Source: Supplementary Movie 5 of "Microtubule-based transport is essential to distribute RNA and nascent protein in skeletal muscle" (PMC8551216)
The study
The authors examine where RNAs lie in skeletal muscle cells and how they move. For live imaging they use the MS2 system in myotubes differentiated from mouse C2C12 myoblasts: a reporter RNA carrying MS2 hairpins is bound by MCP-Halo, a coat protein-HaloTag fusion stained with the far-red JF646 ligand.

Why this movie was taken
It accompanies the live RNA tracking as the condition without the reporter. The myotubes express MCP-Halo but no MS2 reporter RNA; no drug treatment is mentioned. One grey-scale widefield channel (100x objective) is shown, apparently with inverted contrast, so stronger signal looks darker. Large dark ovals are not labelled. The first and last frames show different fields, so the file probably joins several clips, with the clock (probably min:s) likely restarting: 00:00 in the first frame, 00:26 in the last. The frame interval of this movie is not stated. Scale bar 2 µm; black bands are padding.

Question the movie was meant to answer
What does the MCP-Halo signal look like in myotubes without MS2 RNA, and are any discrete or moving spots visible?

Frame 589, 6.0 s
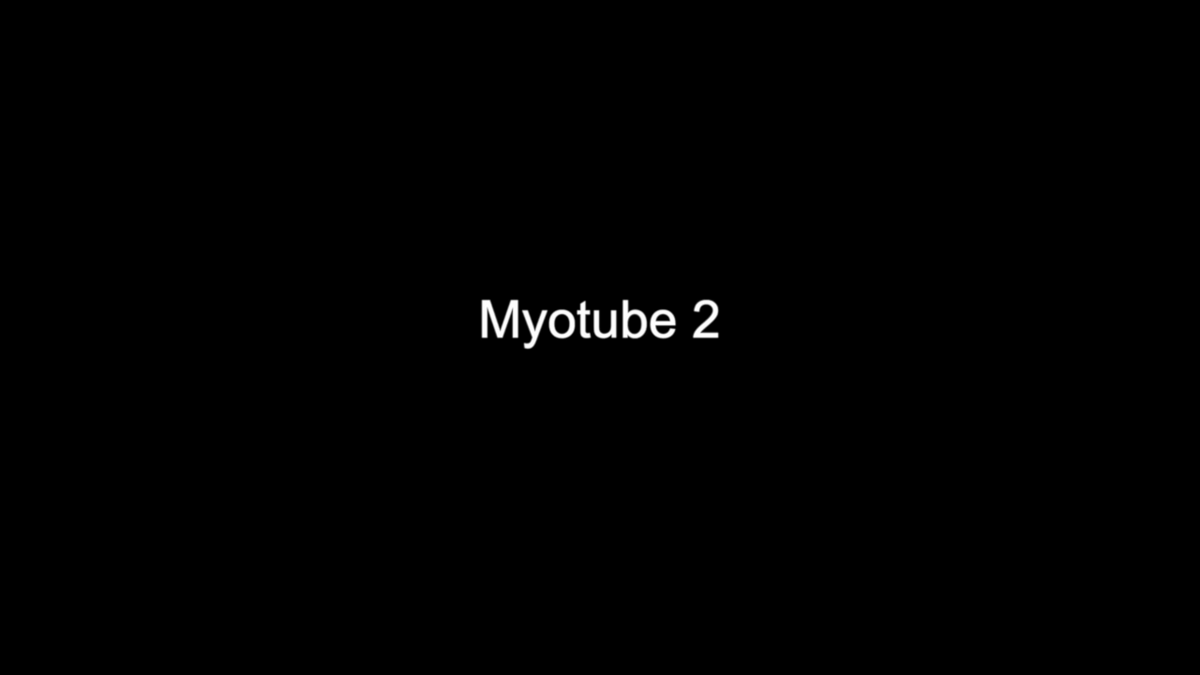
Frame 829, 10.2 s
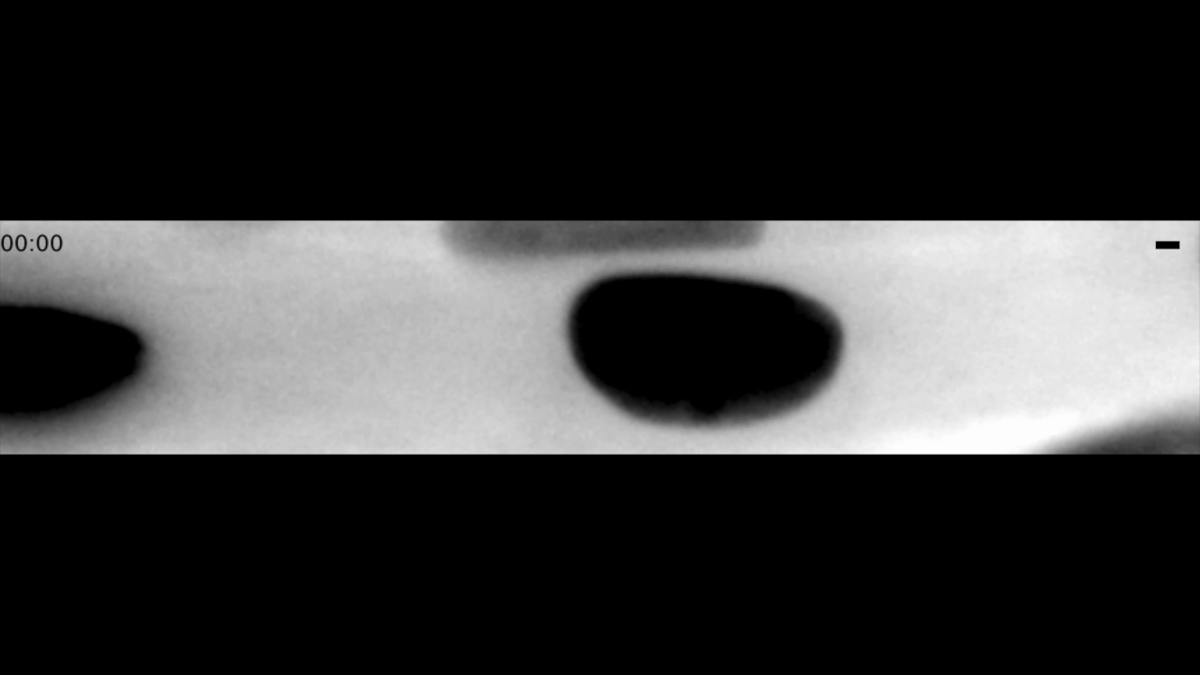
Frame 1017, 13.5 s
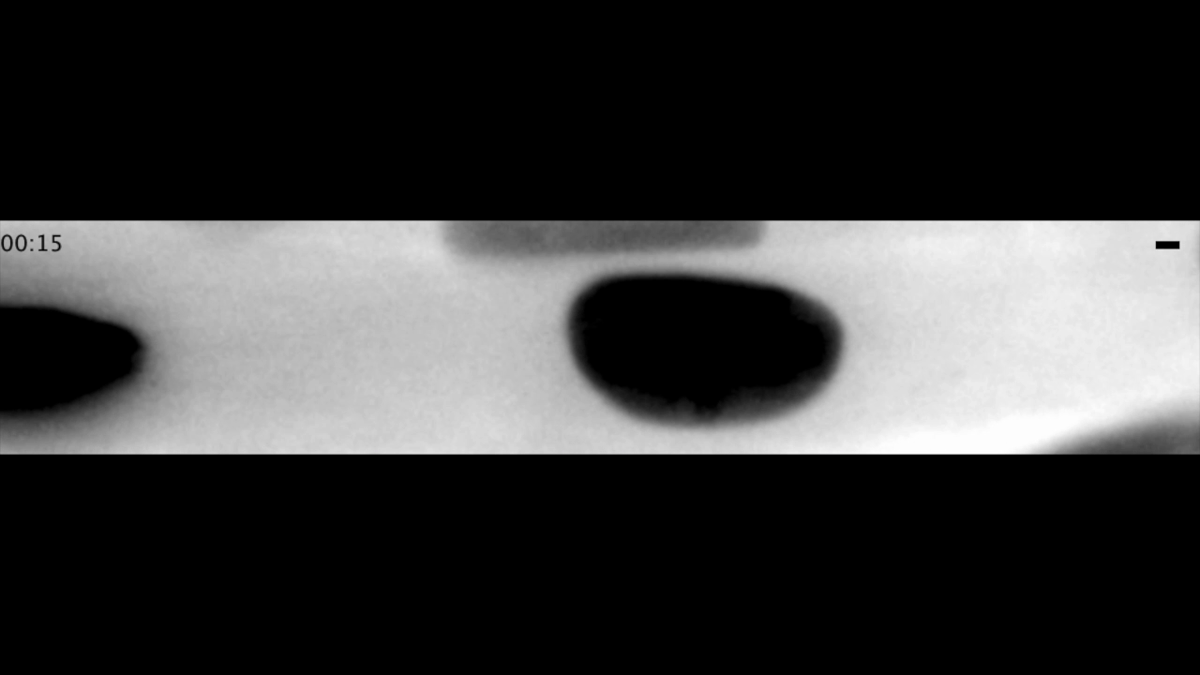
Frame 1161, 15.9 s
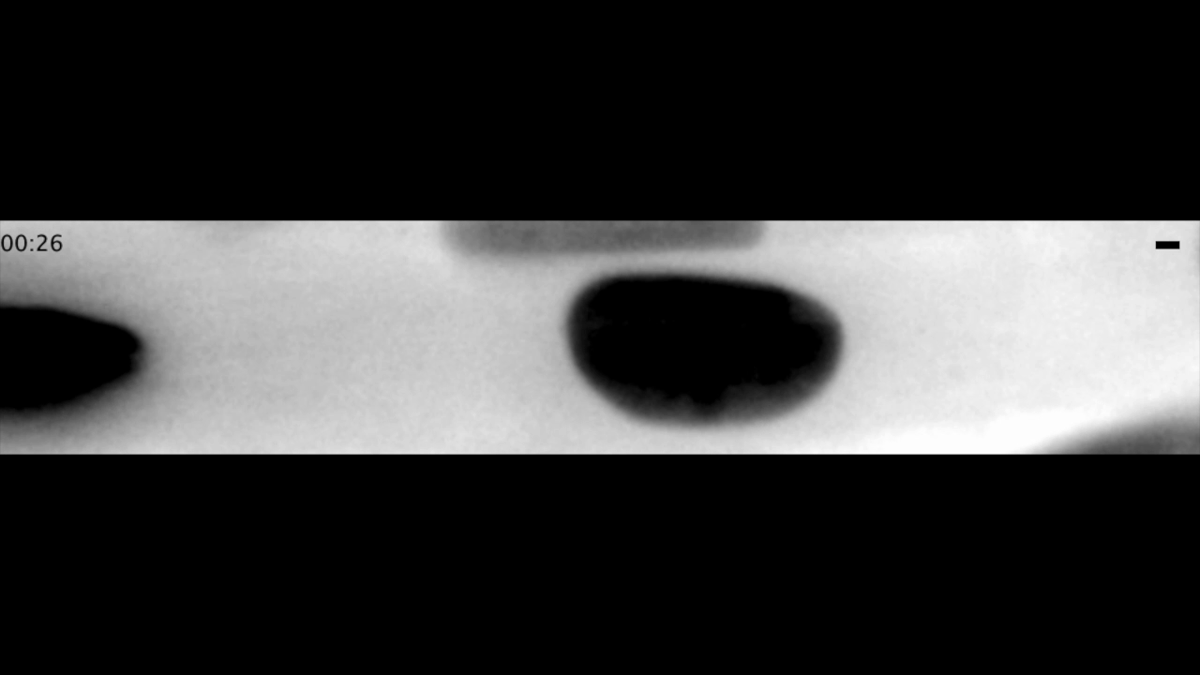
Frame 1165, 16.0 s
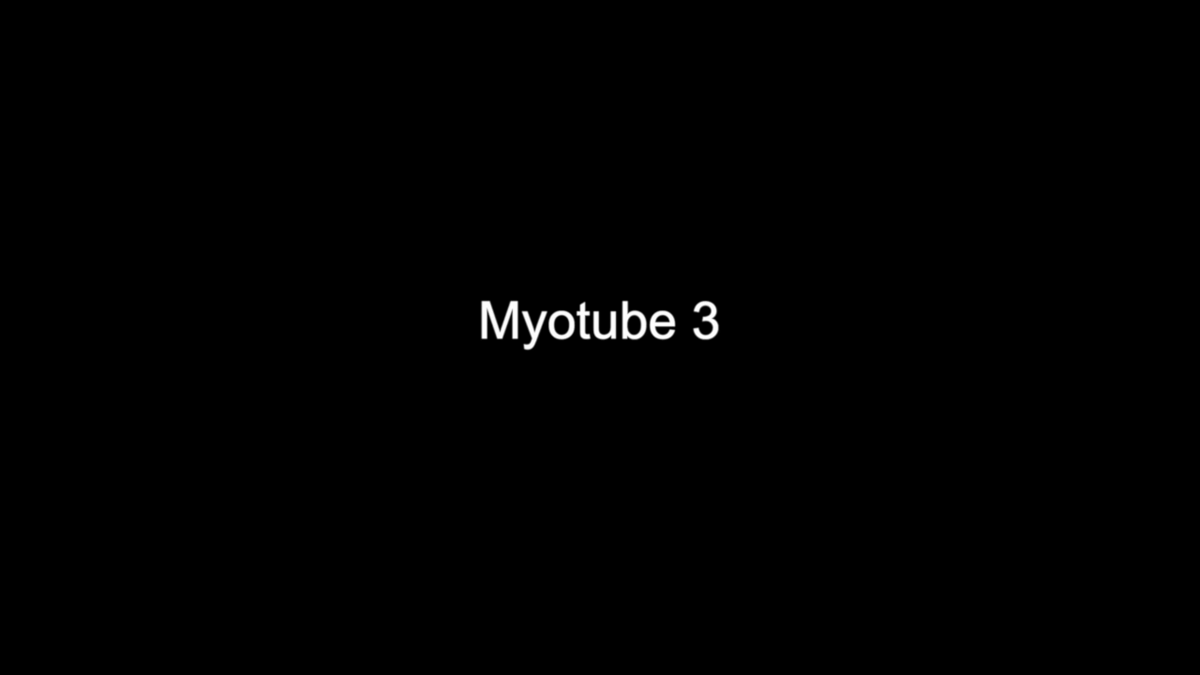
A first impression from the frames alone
A faint MCP-Halo spot makes a one-way run, speeds up and stalls, with no hairpin RNA in the cell. Seen (tracking in the notes; too faint to follow on the contact sheets): a spot about 0.7 µm wide and about a tenth above the haze moves about 2.6 µm away from the nucleus. It goes from under 0.1 to about 0.2 µm/s, then is almost still from clock 00:21, while a patch about 5 µm away stays put. Established: without MS2 hairpins no reporter RNA should be marked, and lysosomes and other vesicles move on microtubules with pauses. Inference: coat protein or dye in a vesicle, a small MCP assembly, or MCP bound off-target to a cellular RNA or RNP granule is carried by a motor. This matters because directed motion alone then cannot certify a spot as reporter RNA. The weakness is that this is one track at low contrast.

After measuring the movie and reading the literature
Moving specks in muscle cells lacking tagged RNA
In 2 of 3 control muscle cells that carry the glowing RNA-binding protein but no tagged RNA for it to bind, one faint speck each travels 2 to 3 micrometres in one direction, though what the specks are is unknown.

What these specks are could not be tested: the paper has no marker, dye-only or drug-treated cells without the reporter. What follows concerns motion, not cause.

The control movie shows three myotubes with the fluorescent coat protein but no hairpin RNA. In 2 of 3, one discrete spot travels.

In myotube 2 a spot about 0.6 µm wide starts roughly 4 µm from the complete nucleus and moves 2.7 µm away from it along the cell axis. It creeps for ten seconds, moves at 0.22 µm/s for about eight, then nearly stops. The kymograph shows one unbroken slanting line beside static features. Haze and a neighbouring patch moved a pixel or less and the nucleus less than half a pixel. The first reader's observation is confirmed.

The same search found a second run, in myotube 3: about 2.35 µm in 26 s, peaking near 0.15 µm/s, with texture nearby still. Myotube 1 has none. Under a strict rule, set after seeing both runs, these are the only two tracks that pass, and none passes in 67 time-shuffles. Several results are less kind. Looser rules let shuffled tracks through, an early tracker missed both runs, and at half frame rate only one of four half-sampled copies recovered its run. The nocodazole movie therefore says little: no strict runs in eight windows, but too little sensitivity.

I favour a motor-carried vesicle holding HaloTag protein or dye. Off-target binding to a cellular RNP, or a coat-protein assembly, is the main alternative. Both are inference.

The consequence is narrow. By the written criteria (over 1 µm in one direction) both spots would count as directed, at speeds within the 'crawling' range, which the authors describe as a novel RNA transport state with median 0.11 µm/s. Fig. 8 plots no control tracks, and I found no text on what this movie shows. Reporter cells generally carry many more spots, so the main conclusion is not threatened, and I did not measure how much of the crawling class could be affected.

The nearest paper opened, PMC10256740, reports diffuse signal in C2C12 myoblasts with MCP-Halo and JF646 but no reporter. What is left as new is two tracked runs in such a control. That is a caution about a control, built on two events; the decisive test is many no-reporter myotubes with a lysosome marker, alongside dye-only cells.

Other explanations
(1) MCP-Halo bound off-target to a cellular RNP, or a small coat-protein assembly carried by a motor: about 25%. For: speed lies in the range of the paper's 'crawling' RNAs (median 0.11 µm/s, max distance 4 µm). Against: off-target binding would probably give many stationary spots too, and few are obvious; RNA content untested. (2) Reporter RNA from a stray reporter cell or mislabelled dish: about 5%. Against: reporter cells usually show many spots, although Movie 4 myotube 5 shows few. (3) Local flow, contraction or stage drift: about 5%. Against: nearby texture moved 1 px or less for both spots, but widefield haze is an imperfect flow marker. (4) Chance linking: about 2%. Against: 0 of 67 shuffles pass. (5) Debris above or below the cell, or other: about 8%; not excluded.

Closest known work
Nearest: PMC10256740 (opened): later C2C12 myoblast study, MCP-Halo and JF646, states that fusions without MS2 reporter give diffuse signal and that the reporter yields motile granules. Same system and control; differs in being myoblasts, MBNL fusions, and in mentioning no motile spots in the control. Left as new: two tracked one-way runs in no-reporter myotubes. PMC8551216 (opened): source, directed motion of tagged RNA, control not tracked. PMC13739103 (opened): MCP-4xsfGFP in wild-type mouse brain, bright spots absent. PMC11156585 (opened): RNA granules co-move with LAMP1 vesicles in neurons, PP7 coat protein-HaloTag with JF646; untransfected cells had no Halo signal, which is not a coat-protein-only control. PMC9385206, PMC3280339, PMC6913125: search abstracts only, not opened.

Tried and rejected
First tracker missed both runs because its noise estimate included the moving spot; replaced by frame-difference noise. A check returned nothing and was rerun. Half-rate comparison with nocodazole: control myotube 2 gave 0, the nocodazole myotubes 0, 3, 2 and 2 directed candidates, similar to shuffles; one nocodazole candidate was 2.19 µm in 22.7 s at snr 6.5. It failed its positive control. Under the strict rule in 26-s windows nocodazole gave 0, again with poor half-rate sensitivity. Neither is used. Point-follower drift of +0.5 µm on two static patches is peak wander; cross-correlation gives 0 px for the main one. Candidates of 1.1-1.7 µm in all three myotubes were rejected: within or near the shuffled range, and those drawn as kymographs showed no line. Directed-event rate in Movie 4 was not measured (about 2 s between decoded frames, different display). Brightness against reporter spots is not comparable: different display scaling, and the brightest spots were chosen.

